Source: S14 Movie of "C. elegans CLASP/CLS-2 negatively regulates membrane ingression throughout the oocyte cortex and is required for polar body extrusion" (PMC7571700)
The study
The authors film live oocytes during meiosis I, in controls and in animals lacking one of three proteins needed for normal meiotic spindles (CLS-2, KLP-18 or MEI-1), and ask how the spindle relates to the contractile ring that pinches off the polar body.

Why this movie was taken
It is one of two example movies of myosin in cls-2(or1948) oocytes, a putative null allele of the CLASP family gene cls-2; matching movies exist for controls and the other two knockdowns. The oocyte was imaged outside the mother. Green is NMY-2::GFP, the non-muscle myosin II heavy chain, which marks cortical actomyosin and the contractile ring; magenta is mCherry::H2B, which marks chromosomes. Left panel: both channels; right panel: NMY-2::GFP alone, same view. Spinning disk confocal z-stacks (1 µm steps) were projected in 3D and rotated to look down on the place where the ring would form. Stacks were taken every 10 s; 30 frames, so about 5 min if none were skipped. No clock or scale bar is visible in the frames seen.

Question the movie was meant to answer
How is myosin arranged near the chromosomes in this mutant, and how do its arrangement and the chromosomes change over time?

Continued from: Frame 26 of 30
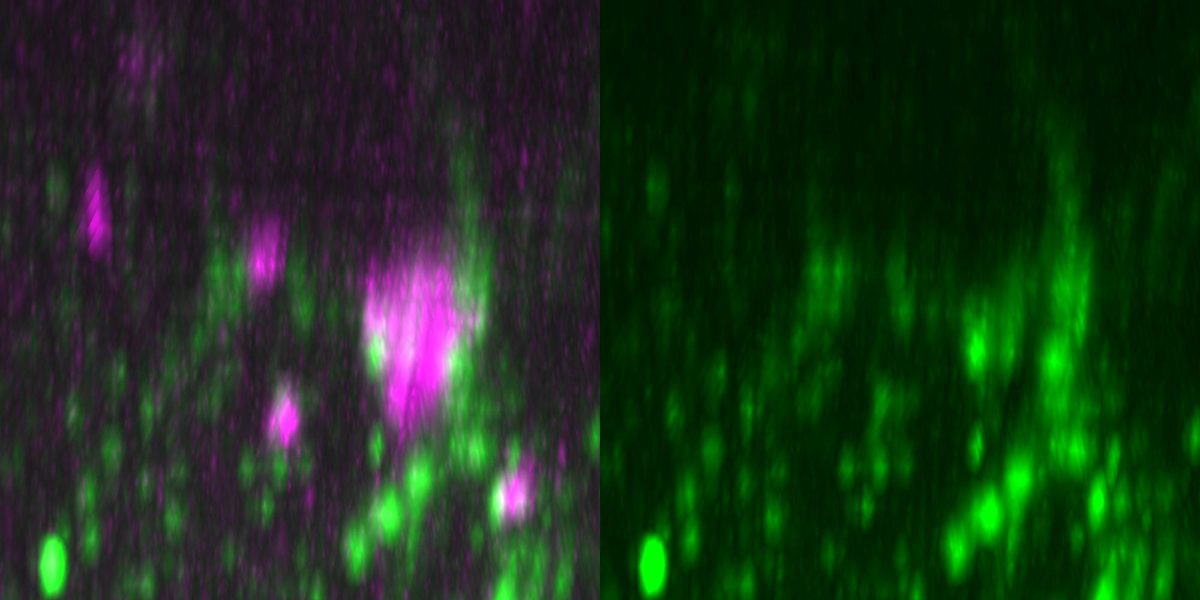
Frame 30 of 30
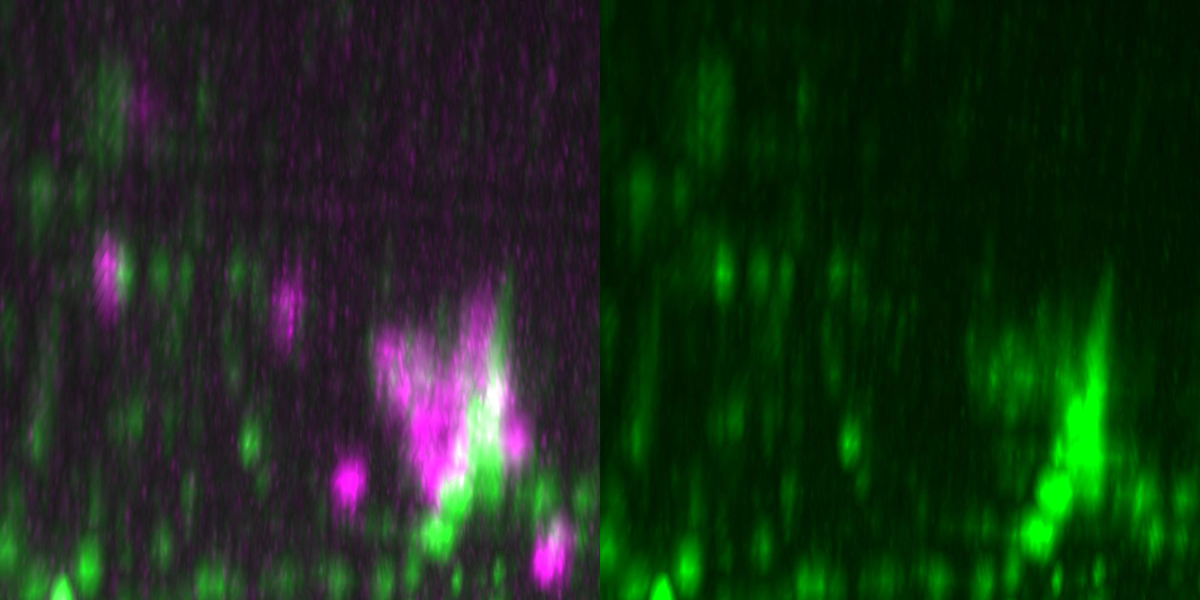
The cortex rebuilds the band beside the chromosomes into its densest myosin there since about 200 s, although it is much smaller than the accumulation that flanked the mass around 180 to 190 s. NMY-2 first sharpens against the H2B mass and briefly arcs beneath its taper, then over about 20 s this arc and the neighbouring file of patches compact into a thick band reaching the taper. Renewed recruitment plus local contraction probably drive this. The opposite flank keeps only weak, diffuse myosin, so the ring stays open. The band now lies over the edge of the mass, so the chromosomes are no longer in a myosin-poor area.

The mass and the small H2B bodies shift in broadly the same direction by similar amounts, while the file of patches moves less, so the taper meets it. In the last 10 s the mass forks at its broad end, and an H2B lobe that had just shown beyond the band becomes distinct. Contraction could be deforming the chromosomes, but tilt or an overlapping sperm nucleus coming into view could look the same. The fork's arms stay joined, so this is not clear segregation.

Through the last frame, myosin stays contractile but never encircles the chromosomes. From other work, rings in cls-2 oocytes are absent or unstable and often collapse into a single furrow (PMC10569601); loss of the spindle, loss of microtubule stiffness under the cortex, or both could be the reason.

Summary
In a normal *C. elegans* oocyte, a spindle held at the cortex is accompanied by an actomyosin ring that closes between two chromosome sets. In both control movies of this study, NMY-2 starts as patches around a cleared zone and gathers into such a ring. In this *cls-2* oocyte it starts in much the same way, but no closed ring follows.

From 0 to about 80 s, NMY-2 patches around one large H2B mass collapse and re-form out of step within tens of seconds, and the area of bright myosin falls to a fraction of its start, partly because the view shifts. By about 150 s, myosin has aligned into a long band on one side, which breaks up by about 190 s. Bright myosin rises again, peaking near 180 to 190 s as a dense accumulation and second band on the opposite side; this lies against the chromosomes by about 220 s. It dims near 250 s, then is rebuilt by 290 s as a smaller band overlapping the mass.

The mass never separates into two clear sets, although it forks at the end. Several small H2B bodies of uniform size, about a third of the mass's width, move partly independently of it. They are most likely sperm nuclei on the outside of the oocyte, which also surround normally segregating ex utero oocytes in this study, so their apparent joining and detaching is probably overlap. View jumps along the stretched axis, tilt and depth limit how far movements can be interpreted. Times assume no skipped stacks.

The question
Myosin near the chromosomes is arranged as patches and then one-sided bands, never a closed ring. Bright patches lie within reach of most of the mass's outline at the start (20 of 24 angular sectors) and on 16 of 24 near 150 to 180 s, but on only 6 at the end. The same measure in one control dips to about half, then rises above 20 as its ring forms. The partly myosin-poor area over the mass (frames 1, 9 and 16) is lost as myosin compacts onto one flank (frames 18–23) and finally overlaps it (frame 30). The chromosomes stay as one undivided mass, forking only at the end.

The movie answers the question partly. The lack of a ring and the instability of the patches are clear. Exact shapes, contacts and chromosome movements are not, and whether any small body is a stray chromosome is unresolved. Polar body outcome is not shown, and one oocyte cannot establish how typical this is. CLS-2 supports the spindle and also limits cortical ingression (PMC10569601), so this movie cannot tell which loss matters here.

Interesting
1. The long bands may be membrane furrows seen edge-on. *cls-2* oocytes form abnormally deep ingressions over their whole surface (PMC10569601), and a *cls-2* membrane movie in this study shows them. Confidence is moderate, since the bands run along the stretched axis and controls also have myosin lines radiating from the ring. A membrane marker with finer z-steps, imaged from the side, would test it.

2. The late myosin band may deform the chromosome mass. The mass forks, and a lobe lies beyond the band, as the band compacts against it (frames 28–30). A furrow could be pushing into the chromosomes, or a sperm nucleus could be emerging from overlap. Confidence is low. Laser-cutting the band or acutely inhibiting myosin should stop the deformation if the band causes it, and a sperm-specific label would identify the small bodies.

3. Ring assembly may begin and then collapse to one side. Myosin partly outlines the cleared area near 150 to 180 s before gathering on one flank, as when rings in *cls-2* oocytes collapse into a single furrow (PMC10569601). Uneven tension in a softened cortex could do this, or a missing spindle cue. Confidence is low to moderate. Restoring cortical stiffness, for instance with taxol, without restoring a bipolar spindle would separate the two.

